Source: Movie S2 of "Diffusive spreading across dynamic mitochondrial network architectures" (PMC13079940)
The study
The authors build a mathematical model and simulations of how material diffuses through mitochondria that move, fuse and divide. They also segment, skeletonize and track mitochondria in time-lapse images of cultured human cells to obtain structural and dynamic parameters for the model.

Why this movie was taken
It gives example images for the three cell lines analysed, one cell per panel: SH-SY5Y neuroblastoma (top), IMR90 fibroblast (middle) and U2OS osteosarcoma (bottom). No treatment is mentioned; the fluorescent tag is not named in the main text. White is the raw mitochondrial signal. Multicolour is the segmentation made with the software Nellie: each connected cluster gets its own colour in the initial frame of the segmentation, and later voxel colours are carried over by flow mapping, so colour is not a measured signal and does not report current connectivity. The raw images are played backward in time, then the segmented images forward, over a span of 116 s. No clock is printed. Scale bar 10 µm in each panel.

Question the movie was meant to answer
How are the mitochondria arranged and connected in each cell, and how do they move or rearrange over this period?

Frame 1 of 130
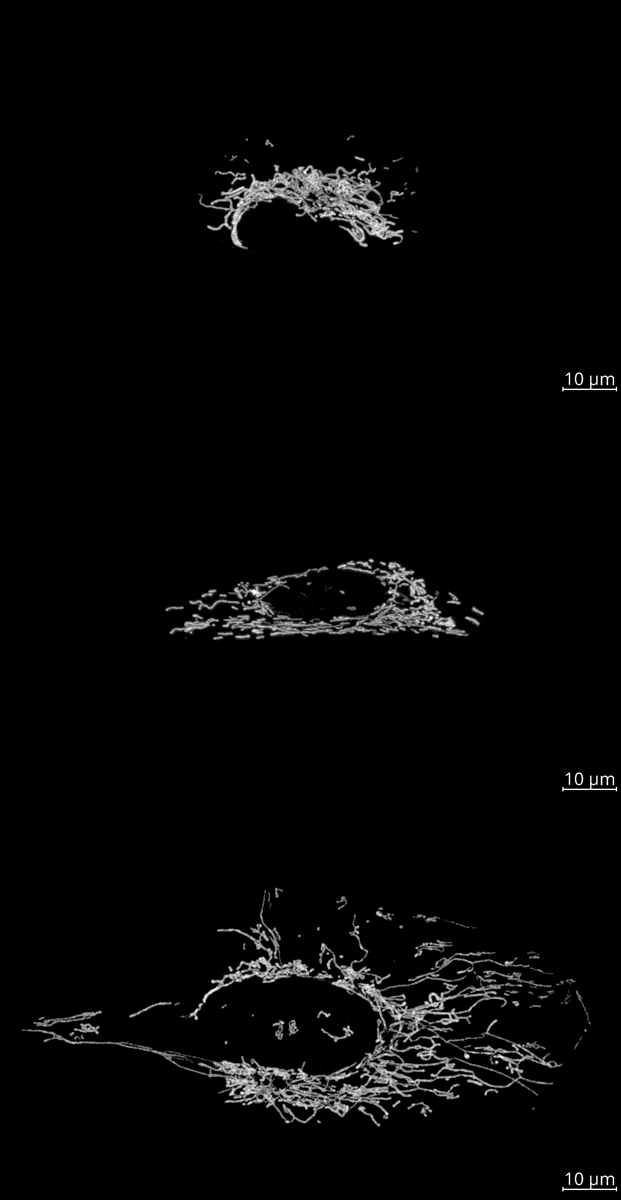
Mitochondria in these three human cells form tubules that motors carry along microtubules, that fuse (mitofusins on the outer membrane, OPA1 on the inner) and that divide through DRP1. This is known from other work; the movie labels only the mitochondria. Proteins and metabolites diffuse along a continuous tubule but need a fusion event to cross to a separate one, so connectivity, fusion–fission rate and motility together set how fast contents spread. The recording, of apparently unperturbed cells, samples that architecture and its motion over 116 s; as the raw part plays backward, this is its latest time point.

All three cells hold their mitochondria around a dark, unlabelled nucleus. The SH-SY5Y cell packs its tubules into a dense cap on one side of the nucleus, with a few fragments beyond. The IMR90 fibroblast has mostly short, separate rods aligned with its long axis, probably along microtubules. The U2OS cell has a crowded perinuclear mass from which long, sometimes branched tubules fan out to one side and a thin bundle enters a narrow extension opposite, alongside isolated dots and short pieces. The few mitochondria within its nuclear outline probably lie above or below the nucleus. Where tubules cross in the dense regions, overlap cannot be told from true fusion.

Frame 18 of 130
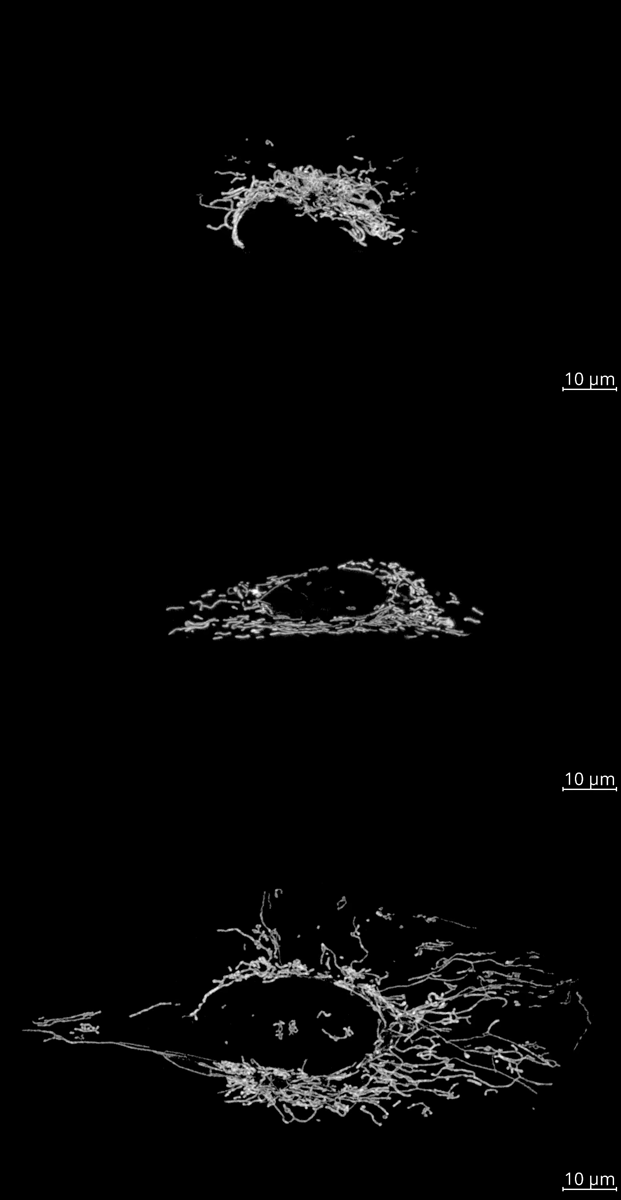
All three cells keep their overall mitochondrial layout here, while single U2OS tubules shift locally. The movie first holds its last time point, so this stretch covers only about 7 s, and because playback is reversed, this frame is the earlier state. In the SH-SY5Y cap and the IMR90 rods, displacements are small. In the U2OS cell, long tubules stay on the same tracks, as expected if microtubules and crowding hold them, while free ends and small pieces rearrange.

In real time, a small ring-like mitochondrion beyond the nucleus opens into a hook. In the fan, a thin side branch about 3 µm long, whose tip touches the tubule below it, draws back into a hook of about half that length, as if its hold or pull were lost. Beneath an arched tubule above the nucleus, a short free rod tilts and forks but stays in place. Fission could explain the opened ring and the released tip, but touching parts separating would look the same. Such local encounters could allow exchange between neighbours without remodelling the whole network.

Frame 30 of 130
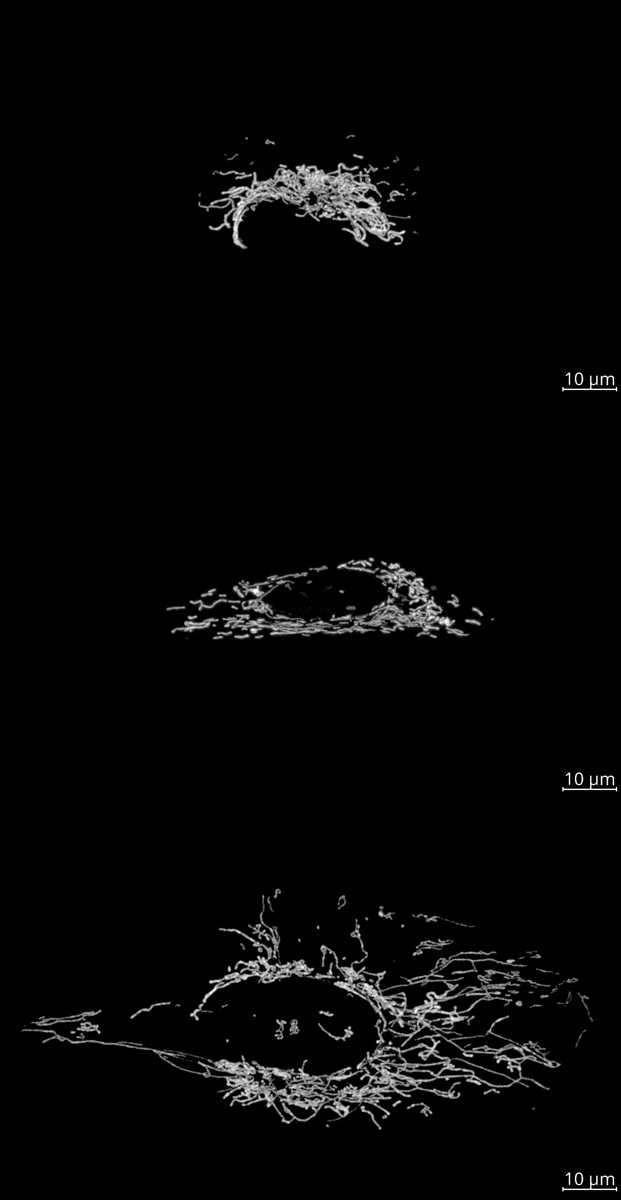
The U2OS network reshapes mainly at free ends and side branches. In about 28 s of real time, running from this frame back to the previous one, the long tubules of the fan keep their routes. A side branch in the fan shortens from about 4.4 to just over 3 µm and thickens, as if the same membrane were drawn back into a shorter tubule, by elastic recoil or a motor pulling inward. In the lower fan, another tubule does the opposite: its tip, already beyond the point where it crosses a junction, advances from about 2.4 to 4 µm past it, probably pulled along a microtubule.

Within the nuclear outline, a short rod bends into a hook arching toward the free end of a curved tubule, while that end draws back by about 1 µm. A gap remains between them, so nothing shows a transfer of material. Under the arch above the nucleus, a spur of about 2 µm loses its connection at the base and stays apart as a rod; fission or a dimming neck could explain this. The SH-SY5Y cap and IMR90 rods change little, so rearrangement is still local.

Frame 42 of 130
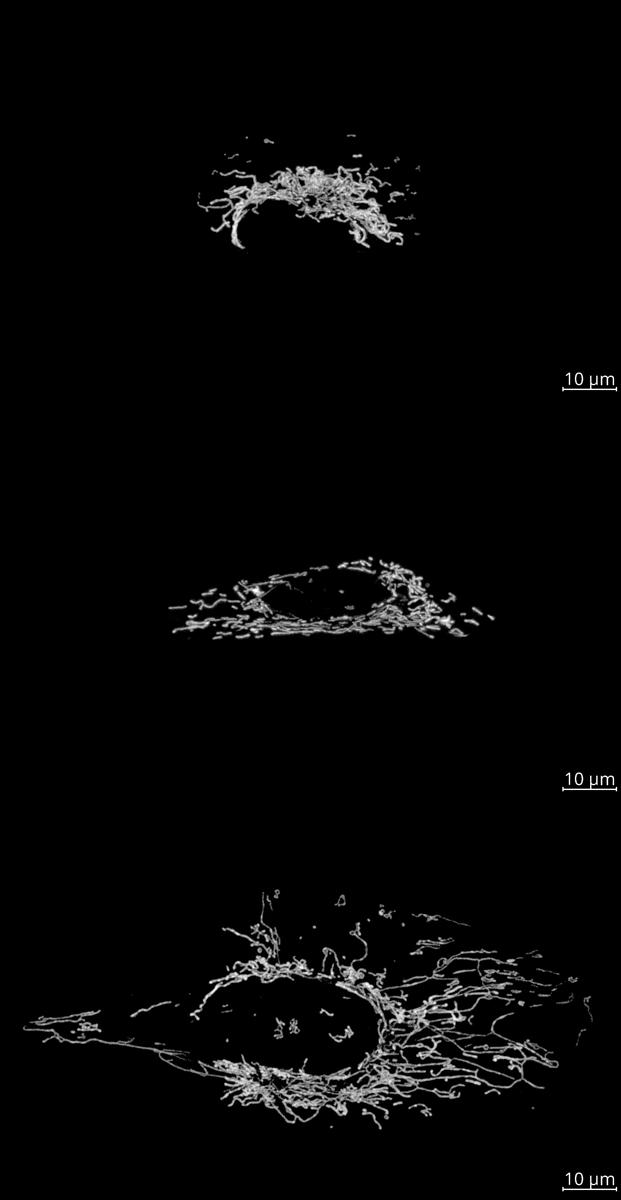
The U2OS mitochondria extend, retract and travel at speeds that fit motor pulling. In real time (this frame back to frame 30, about 28 s), a curled mitochondrion within the nuclear outline sends out a thin tail of roughly 4 µm. The growth takes about 9 s and peaks near 0.7 µm/s, while a short spur on its body is drawn in, so membrane seems to be pulled from one arm into the other. KIF5B, a kinesin-1, pulls similar thin tubules in other cells [PMC7478960]; uncurling, or a segment moving into focus, could contribute.

At the base of the narrow extension, a rod about 2 µm long runs some 10 µm to the perinuclear mass, most of it at about 0.5 µm/s, probably carried by dynein along a microtubule. In the lower fan, a tubule tip meets a junction, continues past it and ends more than 2 µm beyond. The fan's side branch shortens from a longer, curved form, so its retraction began earlier.

In the IMR90 fibroblast, a short rod appears to slide past the outermost rod toward the cell end, where only a small, dim piece remains visible. The SH-SY5Y cap shifts little.

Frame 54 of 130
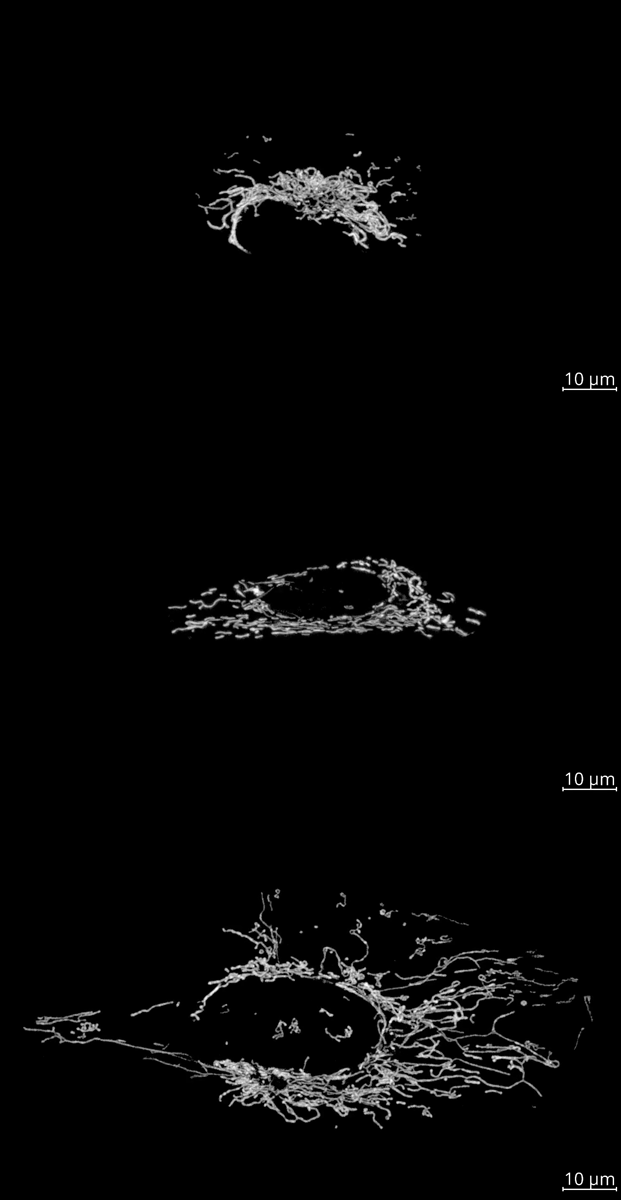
Mitochondrial ends in the U2OS cell meet while the overall network holds, so local contacts change within tens of seconds. In real time (this frame back to frame 42, about 28 s), the small hook beyond the nucleus folds onto itself and closes into the ring that I earlier saw reopen, leaving a short tail outside it. Held contact and self-fusion would both look like this.

At the base of the narrow extension, a thin, free-ended tubule bends until its end meets the neighbouring bundle, and it stays there for the rest of the interval. From nearly the same place, a new thin tubule grows toward the nucleus to about 5 µm. In the upper fan, a side branch extends down from one tubule and appears to bridge to the next. Each could be fusion that opens a new route for diffusion, but crossing tubules would look the same.

At one end of the IMR90 fibroblast, a long body made where two rods overlapped pulls apart; a piece of about 1.7 µm moves outward, while the rods beside it barely shift. This could be fission, or simply one rod having slid past another. The dim tip of the SH-SY5Y tail shortens by about 1 µm.

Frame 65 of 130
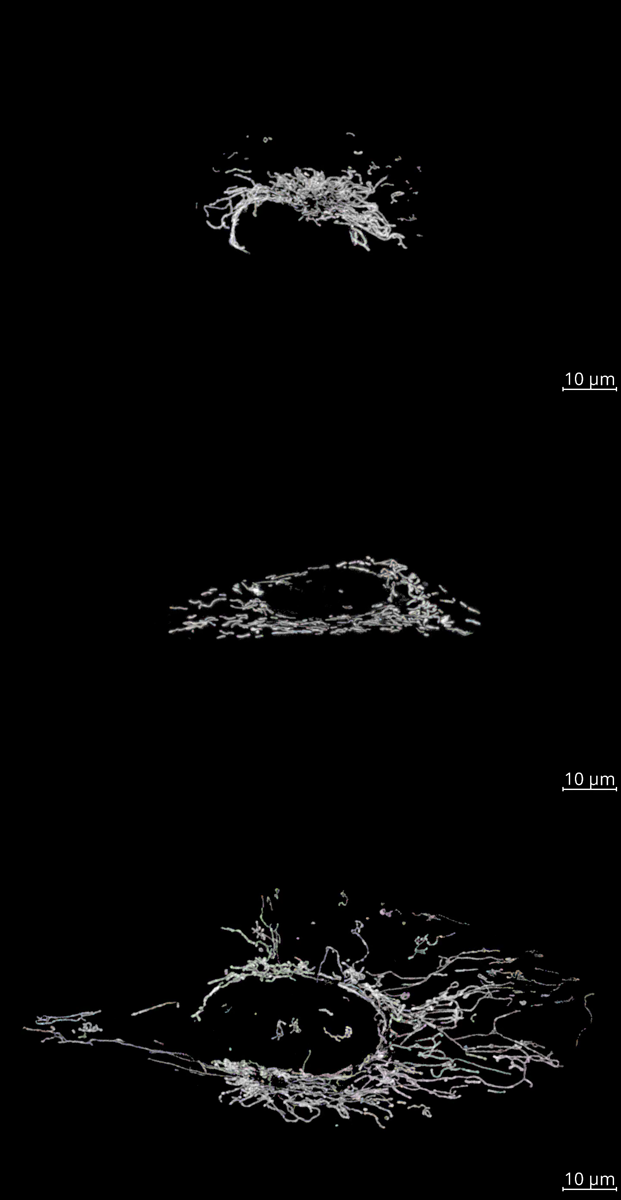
The U2OS mitochondria begin the recording in nearly the layout they keep for its full 116 s, so what changes is the ends and contacts. This frame is essentially the first time point, with the segmentation labels just fading in.

In real time, over the roughly 26 s from here to frame 54, a junction in the lower fan with a stub of about 1.6 µm pulls out a tail of about 4.5 µm, at roughly 0.14 µm/s until it stalls near 21 s, probably along a microtubule by kinesin. In the upper fan, a tubule that starts unbranched grows a side branch of about 2 µm. Beneath the nucleus, a protruding end retracts by about 1.3 µm. At the outermost edge, two thin pieces lie end to end with a gap already between them; one folds its outer end back on itself, but no division is seen.

In the IMR90 fibroblast, one short rod slides outward by nearly 2 µm until it lies alongside the outermost rod, which itself barely moves. Separate rods can therefore meet by travelling along a shared track. The SH-SY5Y cap rearranges little.

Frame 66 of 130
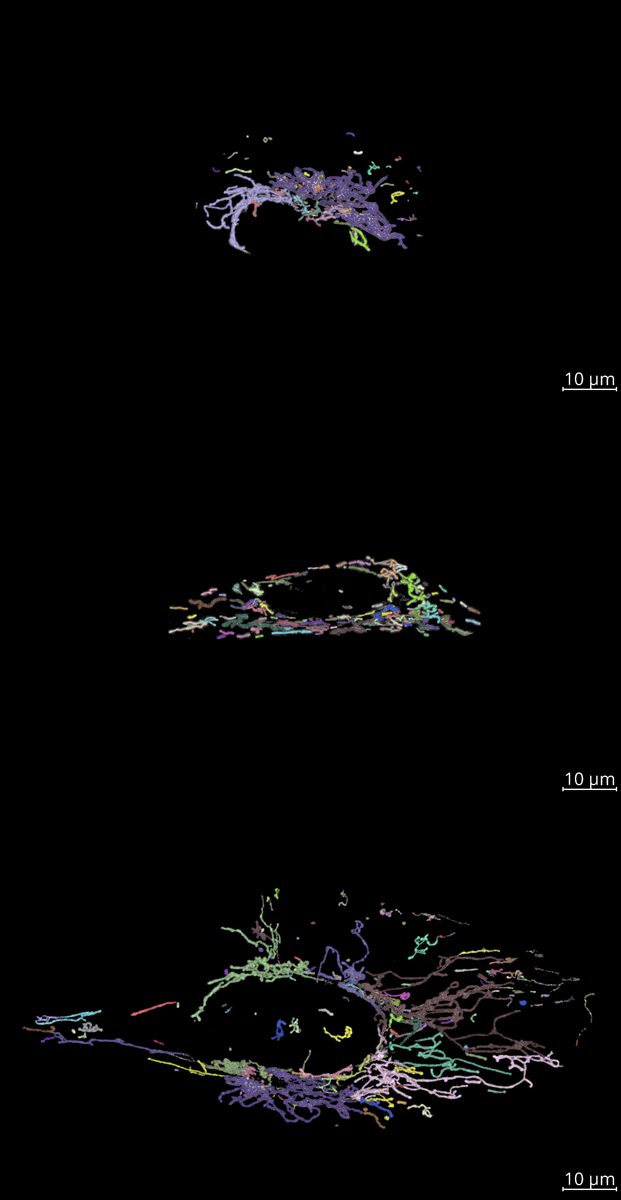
The mitochondria do not visibly move here. The segmentation now shows how far material could spread by diffusion alone at the start of the recording. In the SH-SY5Y cell, one large cluster fills most of the cap and a second forms its tail, so contents could mix widely without new fusion. The IMR90 fibroblast is divided into many small clusters, which supports my reading of separate rods; long-range mixing there would depend more on transport and fusion.

The U2OS cell lies between these. Several large clusters occupy different sectors around the nucleus, the fan is split among at least three, and small pieces remain outside them. Its perinuclear mass is therefore probably not one continuous compartment, though overlap can falsely join tubules and dim necks can falsely split them.

The thin, dim tubules at the outermost U2OS edge carry several labels each, so over-splitting is most likely there.

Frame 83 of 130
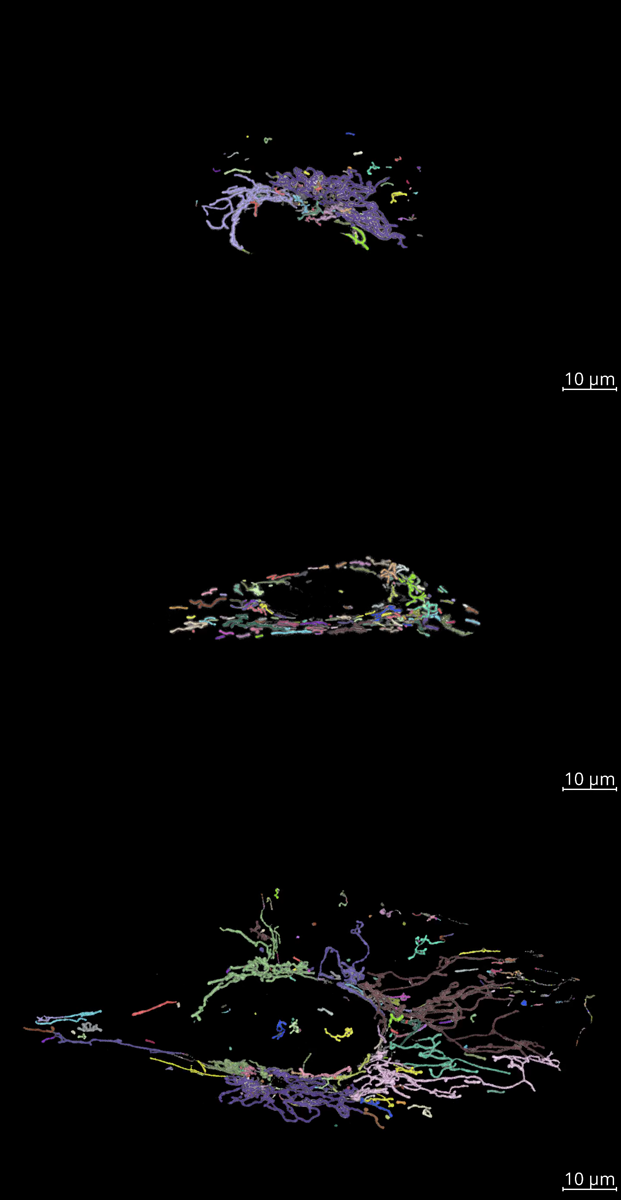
The mitochondria keep their large-scale layout during the first 7 s or so; the image of this first time point was held before motion began. In the lower fan, the stub at a junction lengthens from about 1.6 to 2.6 µm while the junction stays in place, probably because kinesin pulls membrane outward along a microtubule. This supports my reading of outgrowth, and because so little time has passed, the tail is naturally shorter than the 4–5 µm it reached in the raw view. The end protruding beneath the nucleus retracts by just over half a micrometre, again matching the raw view.

Beyond the nucleus, an isolated, branched mitochondrion folds one arm into an S-shaped bend without leaving its place. A small mitochondrion outside the perinuclear mass already carries a closed loop at its end and keeps it, so its loop is older than this recording. In the IMR90 fibroblast, a short rod slides outward and begins to overlap the outermost rod, while the other rods barely move. The SH-SY5Y cap moves little. Early exchange in all three cells therefore probably depends mostly on existing connections.

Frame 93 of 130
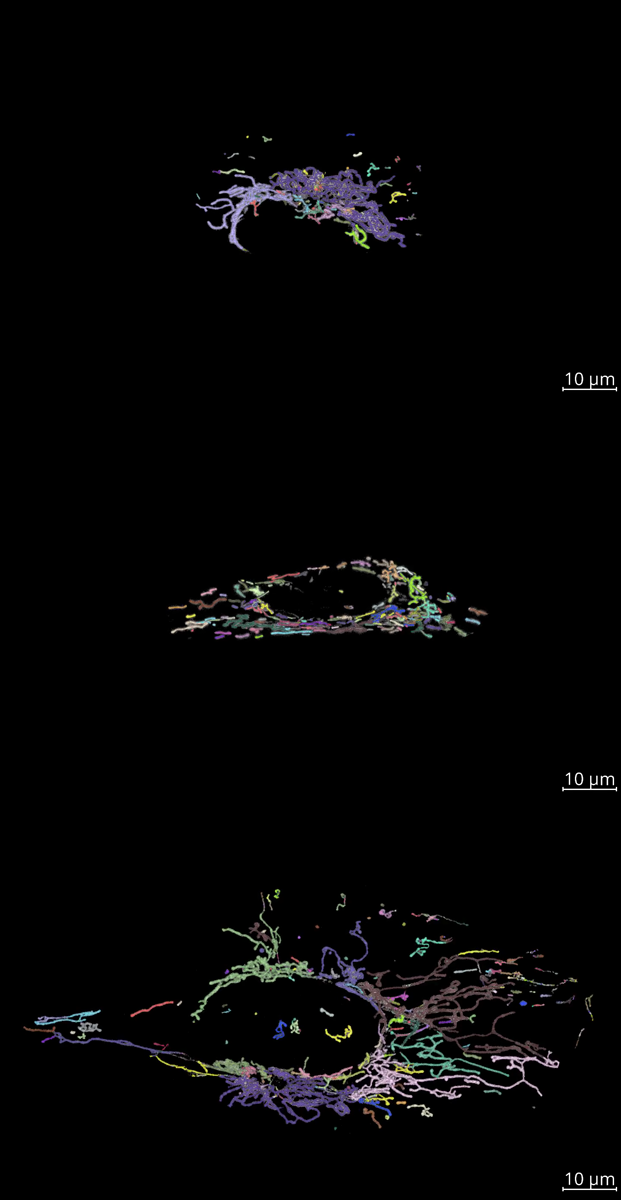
The U2OS mitochondria keep extending and bending their free ends over these roughly 23 s, while most branch points and main routes stay in place. In the lower fan, the tail at the junction grows from 2.6 to about 4.5 µm, matching the raw view. Nearly all of this comes in the first 14 s, at about 0.14 µm/s, and then it stalls; this is slow for unloaded kinesin and suggests pulling against membrane tension. In the upper fan, a tubule that had no branch sends one down toward its neighbour.

At the base of the narrow extension, the thin tubule bows and its end reaches the neighbouring bundle at about 28 s. This could position it for fusion, but no exchange is shown. Close by, a new thin tubule of 1–2 µm sprouts from the bundle and swings beside a small rod, which keeps its shape. Tubules pulled out this way by KIF5B can later fuse with other mitochondria [PMC7478960].

In the IMR90 fibroblast, the short rod slides alongside the outermost rod and the overlapping pair lengthens outward, consistent with one passing the other or fusing briefly with it. The SH-SY5Y cap hardly changes, so its mixing still depends mainly on existing connections.

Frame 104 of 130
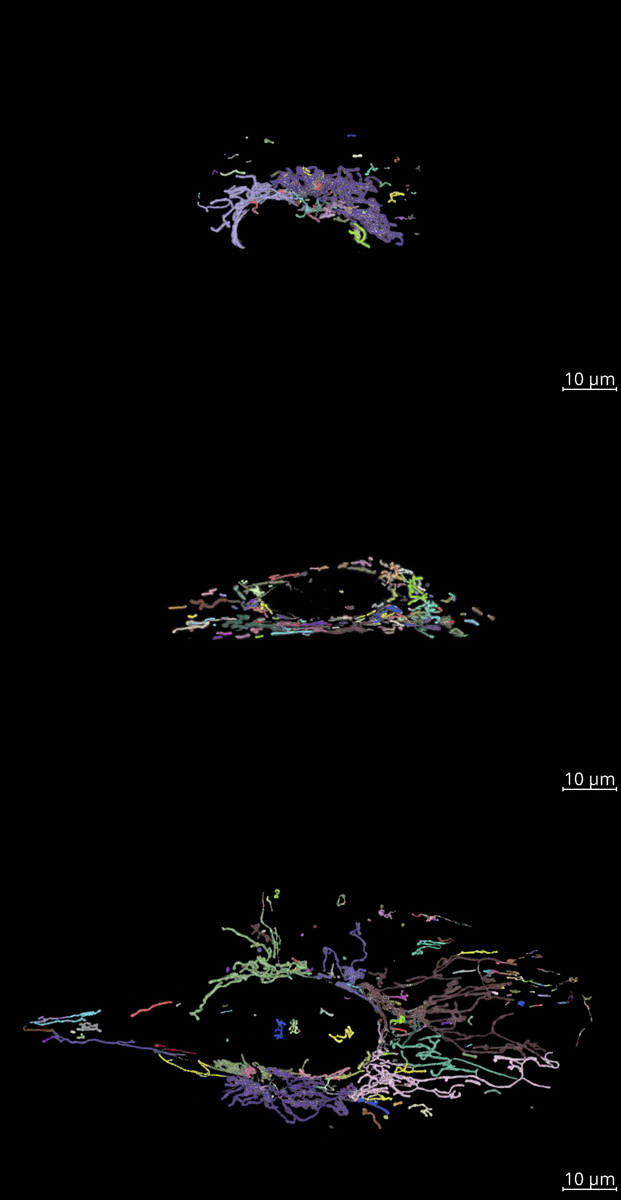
Mitochondrial ends in the U2OS cell now reach neighbours and sometimes meet themselves, while the main network holds over these roughly 26 s. The small hook beyond the nucleus closes into a ring within the first half of the interval and stays closed, confirming the order inferred from the raw view. Even real fusion here would only join the organelle to itself, shortening internal paths without exchanging contents with the network.

At the base of the narrow extension, the bowed tubule's end stays on the bundle, and the thin new tubule beside it grows from under 2 to about 6 µm toward the nucleus, at roughly 0.25 µm/s. If microtubule plus ends point into the extension, dynein would be the likelier motor; kinesin on an oppositely oriented microtubule is also possible.

In the lower fan, the tail swings outward and lengthens by about 1 µm, suggesting that its pull has changed direction. A neighbouring tubule touches the base of this tail, draws back by about 1 µm and returns. In the upper fan, the new branch bridges to the next tubule. Only contact is shown in each case.

In the IMR90 fibroblast, a piece of about 1.7 µm separates from the overlapping pair and moves outward; fission or a completed passage would look alike. The SH-SY5Y cap keeps its arrangement.

